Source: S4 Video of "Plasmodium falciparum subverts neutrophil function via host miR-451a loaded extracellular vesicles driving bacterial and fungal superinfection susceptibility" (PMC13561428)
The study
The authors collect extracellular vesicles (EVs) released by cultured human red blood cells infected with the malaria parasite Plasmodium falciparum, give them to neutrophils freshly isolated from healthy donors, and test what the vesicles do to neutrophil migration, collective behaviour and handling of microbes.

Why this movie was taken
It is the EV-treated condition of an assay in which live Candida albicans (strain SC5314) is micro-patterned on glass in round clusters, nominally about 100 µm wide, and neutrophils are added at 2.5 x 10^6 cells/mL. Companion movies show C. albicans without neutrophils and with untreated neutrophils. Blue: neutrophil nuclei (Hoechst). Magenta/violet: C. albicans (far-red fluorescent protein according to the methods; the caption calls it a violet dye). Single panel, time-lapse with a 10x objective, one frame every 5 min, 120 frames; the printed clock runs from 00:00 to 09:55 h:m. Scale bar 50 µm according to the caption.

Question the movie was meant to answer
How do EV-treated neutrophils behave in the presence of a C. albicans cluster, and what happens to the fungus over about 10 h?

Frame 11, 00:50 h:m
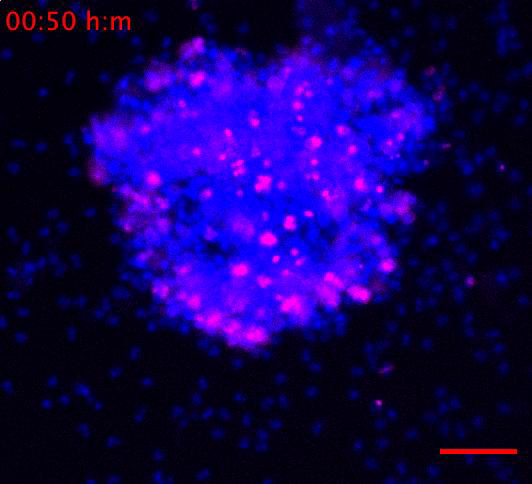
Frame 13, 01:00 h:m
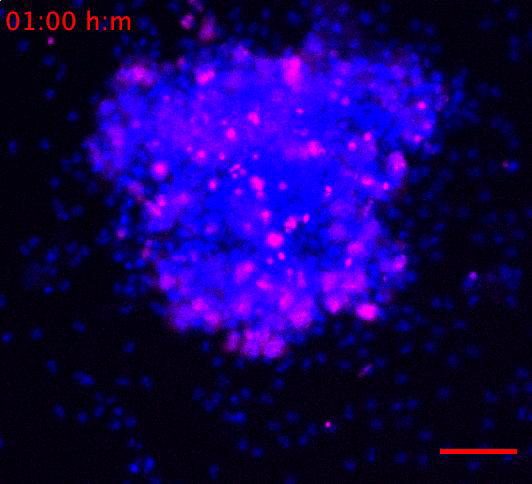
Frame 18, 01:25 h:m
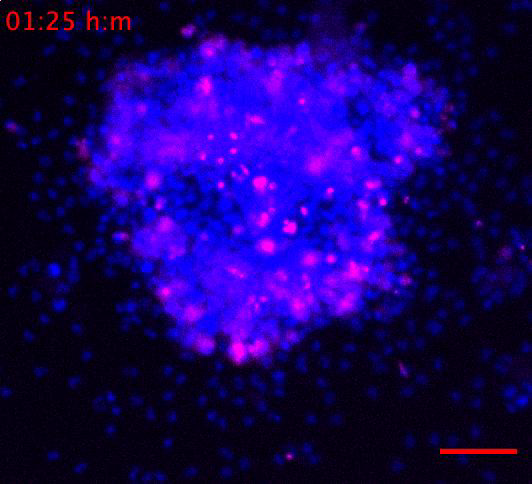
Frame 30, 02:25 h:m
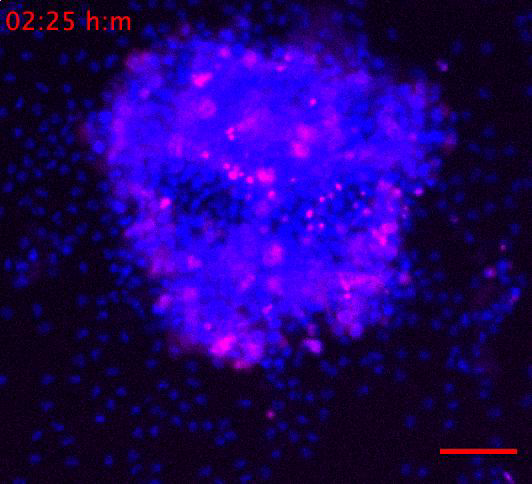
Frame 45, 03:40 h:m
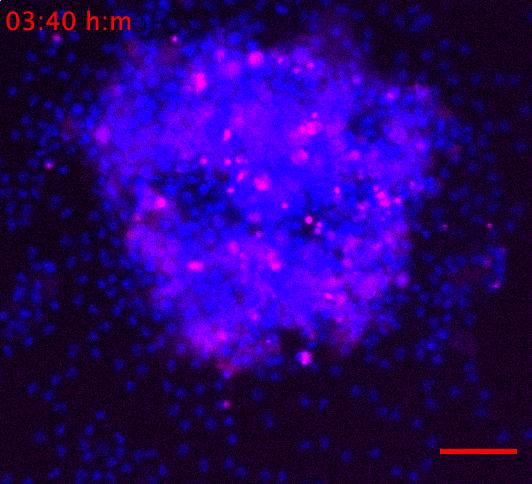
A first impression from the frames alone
Neutrophils may choose the later escape sites by carrying yeast outward in the first hour. Seen: the fungal footprint spreads well beyond the original round patch by about 01:00-01:25. It becomes a broad upper mass with a side lobe and a narrow lower lobe. Loaded clumps collect at the lower tip from about 00:50. The same tip is one of the strongest fungal fringes after 07:00 and the brightest outgrowth at the end. The side lobe, which held little fungal signal when it docked at 00:40, also later bears streaks. Inference: swarming relocates live yeast to a thinly covered rim, so collective capture could seed the later breakout. The notes treat early carriage and late escape separately and do not link them.

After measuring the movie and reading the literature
Neutrophils spread yeast, but escape sites stay unpredicted
In both of the two neutrophil movies, one with malaria vesicles and one without, much of a round patch of live Candida was spread beyond its edge within about one to two hours, but the places that received most yeast were not shown to be the places that gained most fungus hours later.

The first reader proposed that neutrophils, by carrying yeast outward in the first hour, choose where the fungus later escapes. The decisive tests are missing: tracing single yeast, checking that carried yeast is alive, blocking carriage, and many clusters. The test that could be run, whether early yeast predicts late gain, did not support the idea.

The spreading is real in both neutrophil movies. With vesicles, signal inside the original outline falls by nearly a third while the surroundings gain a similar amount, total +12%. With untreated neutrophils 77% leaves the patch and the swarm splits into masses; there the summed signal also falls 21%, so not all of it was recovered. Without neutrophils the patch stays round over the first hour. Vesicles are therefore not required. Whether neutrophils ingest or push the yeast was not resolved.

The lower tip is smaller than it looks, because the field slides about 20 um. Corrected, the clump sits 9-15 um outside the patch at 00:50-02:30, stays about flat in signal until 5 h, then rises about fourfold as its peak moves to 25-34 um. By eye it is continuous throughout. The side lobe docked nearly empty, filled within about half an hour and shows streaks late, with little net gain.

Carried yeast did not predict late gain: angular rho 0.30 (p 0.11) with vesicles and 0.07 (p 0.42) without; 2D ranks 19 and 20 of 36. Two of the four most loaded sectors were the top two for gain and two were low; three of eight gain peaks lay in the carried footprint and three inside the original patch. The frame cuts off upward growth.

Some results go the other way. Early yeast partly predicts where fungus lies at 10 h (p 0.028 by angle with vesicles; rank 1 of 36 in 2D without). This fits yeast staying where it was put. Also, the 7 h fungus predicts later gain in S4 (rank 2 of 36) but not in S3 (rank 29), so the S3 null is weak.

What remains is modest: 78% and 74% of late gain lies outside the original patch, which fits relocated survivors and ordinary marginal growth alike. The source paper reports renewed growth after 420 min but, in the passages read, not where it arises; its Fig 3 could not be viewed. The nearest paper, PMC7184738, times escape from such swarms; zebrafish work shows phagocytes carrying live yeast.

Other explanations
1) Carriage chooses breakout sites (first reader), about 20%. For: tip continuity; two of the four most loaded sectors are the top two for gain; early red partly predicts 10 h red; 78% (S4) and 74% (S3) of late gain lies outside the original patch. Against: no prediction of gain; gain per pixel in the carried footprint (17.5, fold 1.39) is not above the rest of the surroundings (20.2, fold 2.52), though growth creeping out of the footprint would inflate the latter; in S3 it is below the patch (4.3 against 6.1); 3 of 8 peaks are inside the original outline. 2) Marginal growth alone: S2 also extends from its rim; does not explain one dominant tip; compatible with the leading reading. 3) Thin neutrophil cover, about 10%: early neutrophil signal against gain rho -0.18 and -0.05, not significant; the fall of blue minus red in the tip from 98-118 to 27 may be neutrophil death, bleaching or display. 4) Drift artefact: about half of the apparent tip displacement at 01:30 (21 um raw, 11 um registered), not the spread. 5) Frame-1 rim density: rho -0.25 and -0.26, no support.

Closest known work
Nearest, passages opened: PMC7184738 (Hopke 2020), the same type of patterned C. albicans array: swarms delay germination and hyphae escape after nearly 11 h. Same: containment then escape. Left as new: a map showing that the target is spread early; no relocation or site prediction in the passages read. PMC11705959 (passages opened): times hyphal escape past the neutrophil area; no spatial origin found. PMC12256248 (passages opened): swarms on hyphae; no relocation found. PMC7447064 (passages opened): in zebrafish, macrophages carry live C. albicans away and release it; neutrophils engulf yeast. Same: phagocyte carriage; differs: in vivo, no swarm. PMC12636483: search abstract only. Not all full texts or supplements were read.

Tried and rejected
Angular and 2D rotation tests of early red, early neutrophil signal, frame-1 density and early extent against late gain: none significant. Against late red itself, S4 early red and early extent reach p 0.028 and S3 early red ranks 1/36 in 2D: persistence of position, counted in favour of the first reader. Alternative registrations and windows for gain: S4 rho -0.34 to 0.51, lowest p 0.08, positive values mainly without drift correction; S3 -0.18 to 0.44, lowest p 0.08. S3 drift estimates disagree (24 to 44 px down), so S3 maps are less exact. The 20-75 um variant gave nan in S4 (frame edge) and is discarded. Late S2 texture segmentation failed after frame 40; only early values are used. Neighbouring sectors are correlated, so rotation p values are coarse.

